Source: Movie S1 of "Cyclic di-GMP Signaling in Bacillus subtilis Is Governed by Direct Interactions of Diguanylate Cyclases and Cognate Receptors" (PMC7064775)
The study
The authors use single-molecule tracking in live bacteria and biochemistry on purified proteins to ask how the enzymes that make the second messenger c-di-GMP relate to the receptors that respond to it. DgcK is one of three such enzymes (diguanylate cyclases) and is a membrane-integral protein.

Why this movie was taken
It is an example of the raw data used for tracking DgcK. Exponentially growing B. subtilis (strain NCIB 3610, apparently otherwise wild type) express DgcK fused to the yellow fluorescent protein mVenus from the original gene locus, as the only DgcK in the cell. Bright signal is mVenus fluorescence, excited with a 515 nm laser, in cells on an agarose pad. Single greyscale panel, 36 by 40 pixels, about 0.1 µm per pixel judging from the tracking settings. The focal plane was set above the cell centre. Frames are 15 ms apart (stream acquisition), played slowed down at 10 frames per second; 400 frames, so about 6 s. It is not stated which part of the longer recording this is. No clock or scale bar is mentioned.

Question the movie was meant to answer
Where do DgcK-mVenus signals appear in the cell, and how do they behave from frame to frame?

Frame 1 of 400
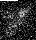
DgcK is a diguanylate cyclase: it joins two GTP molecules into c-di-GMP, which receptor proteins bind. In *B. subtilis*, c-di-GMP is known from other work to restrain motility through the receptor DgrA (YpfA), and the phosphodiesterase PdeH breaks it down. DgcK also feeds YdaK, a membrane receptor that switches on production of an exopolysaccharide; overproduced DgcK and YdaK both cluster at cell poles and septa, whereas DgcK-mVenus from its own locus was hardly detectable, so its copy number is low (PMC5422440). Because DgcK is anchored in the membrane, each molecule should diffuse within that two-dimensional sheet unless something holds it. At 15 ms per frame, a molecule that is free in the membrane should shift or blur between frames, whereas a held one should stay as a compact spot. The experiment therefore asks whether the enzyme roams or dwells at particular sites, where it might deliver c-di-GMP locally to a receptor.

At the start, DgcK-mVenus is unevenly distributed. The strongest signal is a patch about 1 µm across, with a weaker, broken cluster about 2 µm away. This spacing would suit two halves of one rod-shaped cell. The patch is too broad for one stationary molecule and probably contains several, perhaps with out-of-focus light. Isolated bright points elsewhere resemble camera noise, so one frame cannot separate held from mobile enzyme.

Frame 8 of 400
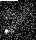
DgcK-mVenus now shows a compact, intense spot about 0.4 µm across, close to diffraction-limited, in the rounded end of the cell. It is absent one frame (15 ms) earlier, and no comparable spot can be followed moving toward it. A fluorophore recovering from a dark state, which yellow fluorescent proteins are known to do, is therefore one likely explanation; a molecule coming into focus is another. With only one frame, held enzyme, a passing molecule and a detector event cannot be separated. Persistence at this place would point to a held enzyme.

Before this, weaker fluorescence taken over the seven frames together outlines one rod nearly 4 µm long and about 0.8 µm wide, and the fainter end of a second cell touching its side near mid-cell. Within the rod, DgcK is brightest in the half away from the new spot, tightening for one frame near the opposite end (frame 4) and otherwise shifting by 0.3-0.6 µm per frame. That is more than the roughly 0.15 µm expected of one membrane protein in 15 ms, so several molecules, probably mobile, are likely to contribute. This patch is faint by now, through bleaching, blinking or movement.

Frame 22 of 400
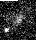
DgcK-mVenus is now dwelling at one place: the compact spot in the cell end is present in every frame since 8, about 210 ms, and stays within about 0.2 µm. That rules out a detector event and makes a passing molecule unlikely. A membrane protein diffusing freely at 0.1-0.5 µm²/s would be expected to move roughly 0.3-0.6 µm in that time; in *B. subtilis*, membrane proteins with six spans split into a mobile class at 0.3-0.6 µm²/s and a nearly immobile one at 0-0.02 (PMC6120080). The enzyme is therefore probably held, perhaps by a partner protein, although the curved cell end could hide some movement. Its ragged, changing edge fits noise or small jitter, and without a bleaching step one molecule cannot be told from a few.

Elsewhere DgcK behaves differently. A faint, broad patch near the far end at frames 9-10 lies closer to mid-cell at 11-12 and at mid-cell by 14-15, about 1.2 µm in 75 ms. This looks like mobile enzyme blurred within each exposure, but it is too fast for one molecule at the rates above, so different molecules probably light up in turn. Another diffuse patch about 1 µm long appears at mid-cell in frames 21-22.

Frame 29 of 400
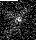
The DgcK-mVenus held near the cell end goes dark within one frame: its spot is still compact at frame 27 and absent at 28 and 29, after about 0.3 s in nearly the same place. A drop this abrupt, without spreading or a trail, suits bleaching or blinking of one fluorophore, so the spot was probably a single enzyme. The protein itself may still be there, unseen. Relocation to mid-cell is implausible, because about 1.6 µm in 15 ms is far too fast for a membrane protein, and the mid-cell signal was already present.

That mid-cell DgcK is less fleeting than I suggested: its signal recurs in every frame examined since 22, about 105 ms, in roughly the same region. It starts broad and weak and becomes more compact by frames 27-29, to about 0.5 µm. Mobile enzyme slowing or being captured would fit, but so would a molecule coming into focus, or one of several going dark.

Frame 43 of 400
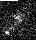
DgcK-mVenus at mid-cell goes dark and then reappears almost where it was: the signal of frame 29 lasts to 30 and is gone from 31 to 35, but at frame 36 a spot about 0.5 µm wide lies within roughly 0.15 µm of its old position. Blinking of a held molecule would explain this, though a different DgcK arriving or recovering there is equally possible.

At first this enzyme stays put: over frames 36-40 (60 ms) its centre remains within about 0.1 µm, less than the 0.15-0.35 µm the free rates predict. It then stretches across the cell at 41-42 and breaks up by 43, its centre shifting about 0.3 µm toward the touching cell. The light is strongest at 42, about a third above its earlier level, so a second DgcK lighting up beside it is as plausible as release and diffusion of the first.

DgcK also lights up in the cell end: weakly and diffusely for one frame at 40, then as a spot about 0.4 µm across at 43, absent at 41-42. It lies about 1.8 µm from mid-cell, so the mid-cell molecule is unlikely to be its source; fluorophore recovery or entry into focus is more plausible. Whether it dwells cannot yet be judged.

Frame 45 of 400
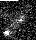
DgcK-mVenus near the cell end stays put across frames 43-45, its centre shifting less than about 0.1 µm over 30 ms. Its recurrence makes a detector event unlikely, but freely diffusing enzyme would move only about 0.1-0.25 µm in this time, so holding is not yet shown. The spot grows brighter and widens from about 0.4 to 0.6 µm, perhaps because the molecule moves into better focus, emits throughout the exposure, or is joined by a second fluorescent DgcK.

Mid-cell DgcK looks more mobile: a broken patch at 43 gathers by 45 into a smaller bright spot with a faint tail, its centre displaced about 0.3-0.4 µm, mostly across the presumed cell axis. One enzyme moving around the curved membrane could do this, though the step is large for the assumed diffusion rates and the centre of a ragged patch is uncertain. One of several molecules going dark would look similar. Renewed compactness alone is therefore not evidence of capture.

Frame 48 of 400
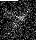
DgcK-mVenus near the cell end holds its place until its fluorescence is lost: the spot stays strong at frame 46, is weaker and broken at 47, and is gone by 48. It was detected for about 60-75 ms, and its centre wandered only about 0.1 µm, against roughly 0.15-0.35 µm expected for the free diffusion assumed earlier. Slow or held enzyme is favoured, though over so few frames the slower free rate is not excluded. Loss without a trail suits bleaching or blinking. The intermediate level at 47 could mean one fluorophore switching off during that exposure, or two going dark in turn; defocus remains possible.

Mid-cell DgcK loses its compact signal at frame 46, then a weaker patch about 0.8 µm wide returns at 47-48, within roughly 0.2 µm of the old site. Blinking of a mobile or defocused molecule would fit, as would a different DgcK. Recurrence suggests enzyme often occupies this region, but it does not show continuous dwelling.

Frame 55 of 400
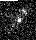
DgcK-mVenus at mid-cell goes from a broad, weak signal to a bright, compact one that stays largely in place. Its centre shifts about 0.3 µm between frames 49 and 50, then wanders only about 0.1-0.15 µm through frame 55 (75 ms), where the free rates assumed earlier predict roughly 0.2-0.4 µm. Slow or newly captured enzyme is therefore favoured, although the slowest free diffusion still fits, and frame 49 could show a different molecule.

The signal is ragged at 51 and 53 and tightens to about 0.4 µm at 55, but its total light changes little, with only a modest dip at 52. It stays near the level of the mid-cell spot at 36-40 and the long-lived end spot before it. One steadily emitting fluorophore, sharpened by noise or focus, therefore explains it better than a second DgcK joining. Diguanylate cyclases must pair two GGDEF domains to work (PMC7825114), but nothing here shows a pair.

About 1 µm away toward one cell end, a diffuse patch recurs from frame 50 and forms a band 0.6-0.7 µm long across the cell axis at 55. Enzyme moving around the membrane, or several molecules, could produce it.

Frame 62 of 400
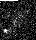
DgcK-mVenus at mid-cell keeps its position until it goes dark, strengthening the case for slow or held enzyme. The spot broadens at frame 56 and tightens again at 57, but its centre stays within about 0.1 µm of its frame 55 position. From frame 50 to 57 (105 ms) it wandered no more than about 0.15 µm, where the free rates assumed earlier predict roughly 0.2-0.45 µm. It is gone by 59 without a trail, which suits bleaching or blinking. The patch toward one cell end had already vanished at 56, so it shows no comparable dwelling.

Only faint, diffuse signal remains along the presumed axis at 59-61, possibly blurred or out-of-focus enzyme. At 62 a bright spot about 0.4 µm across appears near the cell end opposite that patch, absent at 61. It lies about 1.7 µm from mid-cell, too far for the lost molecule to diffuse in 75 ms. Another DgcK recovering from a dark state or entering focus is likelier; one frame cannot show dwelling.

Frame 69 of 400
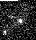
DgcK-mVenus near the cell end dwells rather than roams: the spot that appeared at frame 62 is present in every frame examined through 69. Over those 105 ms its centre drifts only about 0.15 µm, where the free rates assumed earlier predict roughly 0.2-0.45 µm. Slow or held enzyme is favoured, although curvature at a cell end could hide some movement. The spot is compact and strongest around frame 64, then smaller and fragmented at 69, which may reflect partial emission, defocus or noise.

A second DgcK lights up at mid-cell in frame 68, absent at 67, and stays within about 0.1 µm as it becomes fuller at 69. With the two spots about 1.8-1.9 µm apart and visible together, at least two DgcK molecules must be emitting. The mid-cell signal returns after at least 120 ms of darkness to roughly the region occupied before, so a held molecule recovering from a dark state or another enzyme using the same region would fit. Two frames cannot show dwelling.

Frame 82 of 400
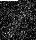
DgcK-mVenus at mid-cell now gives the clearest dwelling there so far. Its compact spot, about 0.4 µm across, is present in every frame from 68 to 78 (150 ms) and stays within about 0.06 µm, where the free rates assumed earlier predict roughly 0.25-0.55 µm. That is little more than localisation error, so the enzyme is effectively immobile, as in the nearly static class known for other *B. subtilis* membrane proteins (PMC6120080). A partner protein or a membrane structure could hold it, but neither is visible here.

DgcK near the cell end blinks: its spot is dark at frame 70 alone, returns at 71 within about 0.05 µm of where it was, and persists to 74 before going dark at 75. Recovery at the same point after a single dark frame suits one held fluorophore rather than a new arrival. The mid-cell spot stays bright throughout and fades only at 79. These separate losses argue against a shift of the whole cell out of focus and suit independent bleaching or blinking. By 82 no compact DgcK signal stands above the noise, so few fluorophores are emitting at once, though dark enzyme may remain at both sites.

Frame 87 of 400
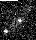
DgcK-mVenus lights up again at both sites that went dark, which suggests that the enzyme keeps using the same parts of the membrane. Near the cell end, it appears at frame 83 as a weak streak about 0.6 µm long lying across the presumed axis, then becomes a bright spot about 0.5 µm wide from 84 onward. The streak could be enzyme moving around the curved end before slowing, or a fluorophore that recovered partway through the exposure. From 83 to 87 (60 ms) the centre wanders less than about 0.1 µm, where the assumed free rates predict roughly 0.15-0.35 µm, so slow or held enzyme is favoured.

Mid-cell DgcK becomes compact at 87, perhaps preceded by a faint point there at 86. The two spots lie about 1.8 µm apart, close to the spacing of the earlier pair. Held molecules leaving dark states would explain this, but so would different DgcK molecules binding at preferred sites.

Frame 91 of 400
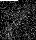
DgcK-mVenus near the cell end stays in place until it stops emitting, while the mid-cell signal proves brief. The end spot is strongest at frame 88 and still bright at 89, becomes weak and broken at 90, and is gone by 91. From 83 to 89 (90 ms) its centre wanders only about 0.1 µm, where the free rates assumed earlier predict roughly 0.2-0.4 µm, so slow or held enzyme remains favoured. The faint frame 90 suits one fluorophore switching off during that exposure, though two going dark in turn or defocus would look similar. The dim patch slightly inward at 91 barely exceeds noise and does not establish escape.

Mid-cell DgcK is clear only at frame 87 and lost at 88, too short to show dwelling. Because the end spot brightens as this signal disappears, independent blinking or bleaching is likelier than whole-cell defocus. Scattered points along the presumed axis at 89 do not persist, so they give no track.

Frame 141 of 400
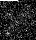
DgcK-mVenus emits only in short episodes over this 750 ms, and almost all of them fall at the two places used before. At mid-cell, weak compact signals at frames 95-96 and 101-102 lie within 0.1 µm of one another and of the site that was held at 68-78, so the same enzyme blinking there is likely. In the cell end, a strong spot appears at 113-115 and barely moves (under 0.05 µm in 30 ms).

The clearest dwelling is in the same end: DgcK lights up weakly at 129 and stays bright to 139 (150 ms) within about 0.2 µm, where the free rates assumed earlier predict roughly 0.25-0.55 µm. It is dark at 140 and faintly back at 141 close by, as a blinking held molecule would be. The successive end spots lie about 0.2 µm apart around the curved tip, so DgcK uses the polar cap as a whole rather than one fixed point, or creeps slowly along it.

A different behaviour shows at 125-128, when broad, weak patches appear in the other half of the cell, first toward mid-cell and one frame later, about 1 µm away, near the far end. One membrane molecule cannot cross that in 15 ms, so separate, probably mobile molecules are likelier.

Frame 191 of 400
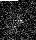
DgcK-mVenus dwells at both preferred places in this interval. After a brief broad patch beside mid-cell at 146-147, a compact mid-cell spot holds from frame 150 to 159 (135 ms) within about 0.15 µm, where the free rates assumed earlier predict roughly 0.2-0.5 µm. DgcK also emits in the polar cap at 152 and from 155 to 161, so at least two molecules fluoresce together. The polar signal is less tightly held: it wanders about 0.25 µm and blurs at 157-159, which slow diffusion around the cap would explain, then goes dark at 162.

From 165 to 193 the mid-cell signal is dimmer and switches on for one to three frames at a time, with dark gaps between. Each time it returns within about 0.12 µm over 420 ms, where free diffusion predicts at least 0.4 µm. One held DgcK with a blinking fluorophore is the simplest reading. Single yellow fluorescent proteins are known to pass from a first long bright period into fast blinking (PMC4571581). Different molecules binding one fixed site remain possible.

The pole lights up once more at 187-189, as a small spot within the same cap.

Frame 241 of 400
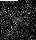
DgcK-mVenus emits at mid-cell again after a dark stretch, so enzyme with a working fluorophore is still there. The flickering signal ends at 193 and no compact spot stands out from 194 to 219. From 220 to 237 a spot about 0.3 µm wide comes and goes: it is clear at 220-222, 225, 230-232 and 236-237, weaker or broader at 227-228, and dark or doubtful between. Blinking of one fluorophore fits these short on and off periods.

This enzyme is slow but not fixed. Its centre moves about 0.2 µm in 255 ms, less than the 0.3-0.7 µm predicted by the free rates assumed earlier, and lies about 0.25 µm from the site used up to 193. Both shifts run across the cell, from one side toward the other, and hardly along it, while the cell outline stays still. Slow movement within membrane at a division septum would look like this, but no septum is labelled; a different DgcK lighting up further across is equally possible.

The polar cap shows no compact signal in this interval. After 237 only faint haze remains along the rod, from mobile or out-of-focus enzyme or the cell's own autofluorescence.

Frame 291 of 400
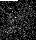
DgcK-mVenus at mid-cell keeps blinking and continues to shift slowly across the cell. After a dark gap from 238, short signals return at 254-256, 259-263, 266, 268 and 271, all within about 0.15 µm of the place last seen at 236-237. After a gap of about five frames it is weakly back at 277 and holds bright from 281 to 288, a stretch of about 150 ms with its fainter ends in which it stays within 0.15 µm, where the free rates assumed earlier predict roughly 0.25-0.55 µm. It is dark at 290.

Between 254 and 289 the centre moves about 0.2 µm in 525 ms, against at least 0.45 µm for free diffusion. The direction is the same as before, so since frame 220 the signal has crossed about 0.35 µm, while its position along the rod changes little. One slow, blinking molecule confined to a band across mid-cell would explain this, as would several molecules lighting up in turn along such a band. By now the spot lies at the side of the rod where the second cell's end touches it, so it may even belong to that cell's pole; without a membrane marker the two cannot be told apart.

A weak patch about 1.1 µm from mid-cell at 274 could be mobile or out-of-focus DgcK, but it gives no track.

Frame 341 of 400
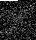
DgcK-mVenus dwells twice more at the edge of mid-cell before the signal is lost. The site is dark from 290 to 301. A strong spot then appears at 302-309 (105 ms) and, after two dark frames, again at 312-314. Over these 180 ms it stays within about 0.2 µm, where the free rates assumed earlier predict roughly 0.3-0.6 µm, and it lies within about 0.1 µm of the spot of 281-289. A single held or very slow DgcK that blinks fits best, although a different molecule using the same place cannot be excluded. A last, weaker spot appears close by at 321.

This site is where the second cell's end meets the rod, so the enzyme may sit in either cell's membrane. The slow shift across mid-cell has now nearly stopped, as it would if the molecule had reached the side of the rod or had been at the neighbour's pole for some time.

At 321-324 a weak, broken patch about 0.7 µm wide appears in the polar cap, around 1.7 µm from mid-cell. It could be mobile or out-of-focus DgcK, but it is gone soon after. The narrow point beside mid-cell at 333 does not recur and may be noise. By 341 no compact DgcK stands out, consistent with most fluorophores being bleached or dark.

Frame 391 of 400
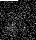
DgcK-mVenus is essentially dark over these 750 ms: no compact spot stands out at mid-cell or either cell end in any frame, although the same search finds the earlier spots readily. The few narrow points, including the brightest at 391, do not recur and resemble those outside the cells, so they give no track. A weak, broken haze about 0.9 µm wide at 391 could be mobile or out-of-focus enzyme, or autofluorescence, but it barely exceeds the noise.

This late silence most likely reflects depletion of working fluorophores after nearly 6 s of laser light. The light from the cells as a whole has fallen to about a third of its starting level, and what remains may be largely autofluorescence. The enzyme itself is unlikely to be degraded so fast, so dark DgcK probably remains in the membrane. The case for slow or held DgcK rests on spots followed frame by frame for about 0.1-0.3 s, and on blinking spots that kept returning to nearly the same place for up to 0.4 s. Nothing here identifies what holds the enzyme, or whether a c-di-GMP receptor lies beside it.

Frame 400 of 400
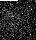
DgcK-mVenus stays essentially dark to the end: over these last 135 ms no spot with the size and persistence of the earlier dwelling ones appears, which fits continued depletion of working fluorophores. The broad haze of frame 391 does not persist. Narrow points do light up within about 0.4 µm of one another in that region at frames 391, 393, 397 and 399, but not at 394 or 395. A weakly emitting, blinking DgcK is conceivable, yet most are narrower than a fluorophore's image and similar points occur outside the cells, so noise is likelier. The faint streaks at 400 give no track.

The movie as a whole therefore shows DgcK in brief episodes, nearly all in one polar cap or in a band across mid-cell, with most spots staying within 0.1-0.2 µm for about 0.1-0.3 s. Slow or held enzyme is favoured there, alongside weaker, broader signal elsewhere in the rod that may be mobile enzyme. One rod and the end of its neighbour cannot give the proportions, and no receptor is labelled here.

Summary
DgcK makes c-di-GMP at the membrane, so its location decides where the messenger is produced. Summed light outlines a rod about 3.7 µm long and 0.8 µm wide, with a second cell's end touching it near mid-cell. Early light is diffuse, as expected from several emitting, possibly mobile enzymes. Individual DgcK-mVenus signals then emerge in one polar cap and at mid-cell, and most dwell. At the pole, spots stay within about 0.2 µm at 0.1-0.4, 0.9-1.1, 1.2-1.3 and 1.9-2.1 s, with shorter or looser episodes near 0.65, 1.7, 2.3-2.4 and 2.8 s. At mid-cell they hold at 0.3-0.4, 0.5-0.6, 0.74-0.86, 1.0-1.16 and 2.2-2.4 s, spreading at 0.6-0.7 s. From 2.5 s mid-cell DgcK mostly blinks, first at one place until 2.9 s, then between 3.3 and 4.7 s at places lying progressively further across the cell. Most episodes end abruptly without a trail, suiting bleaching or blinking. After about 4.8 s DgcK is nearly silent, probably because working fluorophores are depleted rather than because the enzyme is lost.

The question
Largely answered for this cell. Of about 140 strong, compact detections, all but three lie in one polar cap or at mid-cell, usually as one or two spots over weak diffuse signal. In the companion movie of DgcP, strong signals occur along much of the cell. Dwelling is best shown at the pole in frames 8-27, 62-74, 83-89 and 129-139, and at mid-cell in 50-58, 68-78, 150-159, 281-289 and 302-314. Frames 68-74 and 155-158 show both sites together. Dark gaps within a dwell, such as frame 70, or between returns to one place at 165-193, fit blinking of held enzyme. Possible mobility is weaker evidence: broad patches in the far half at 1-15, 50-55 and 125-128, and the spreading at 41-45. Without a membrane marker or labelled receptor, septum, mobile fractions and receptor contact remain unresolved.

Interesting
1. DgcK favours one polar cap and a band across mid-cell. Overproduced DgcK and its receptor YdaK cluster at poles and septa in other work (PMC5422440), so this low-level enzyme may use the same sites, perhaps to feed YdaK locally. The preference is fairly certain here; the septum is not, because a neighbour touches at mid-cell. Image DgcK with a membrane dye, FtsZ and labelled YdaK in isolated cells, and repeat without YdaK.

2. Between 3.3 and 4.7 s mid-cell DgcK shifts about 0.4 µm across the cell while blinking, far less than free diffusion would allow. One molecule creeping within septal membrane, successive molecules, or one at the neighbour's pole could explain it. Confidence is low. A more photostable HaloTag dye, with intermittent illumination and immobile controls, would follow one molecule longer and show how far blinking shortens the observed dwells.

3. Most bright spots before 2.2 s emit similar total light, as single fluorophores would, and only a few frames (42, 44-46) rise by about a third. Cyclases must pair their GGDEF domains to work (PMC7825114), so a dark partner may be present, but the movie does not show one. Clipped bright pixels limit this. Count bleaching steps and track a dimerisation-defective mutant.

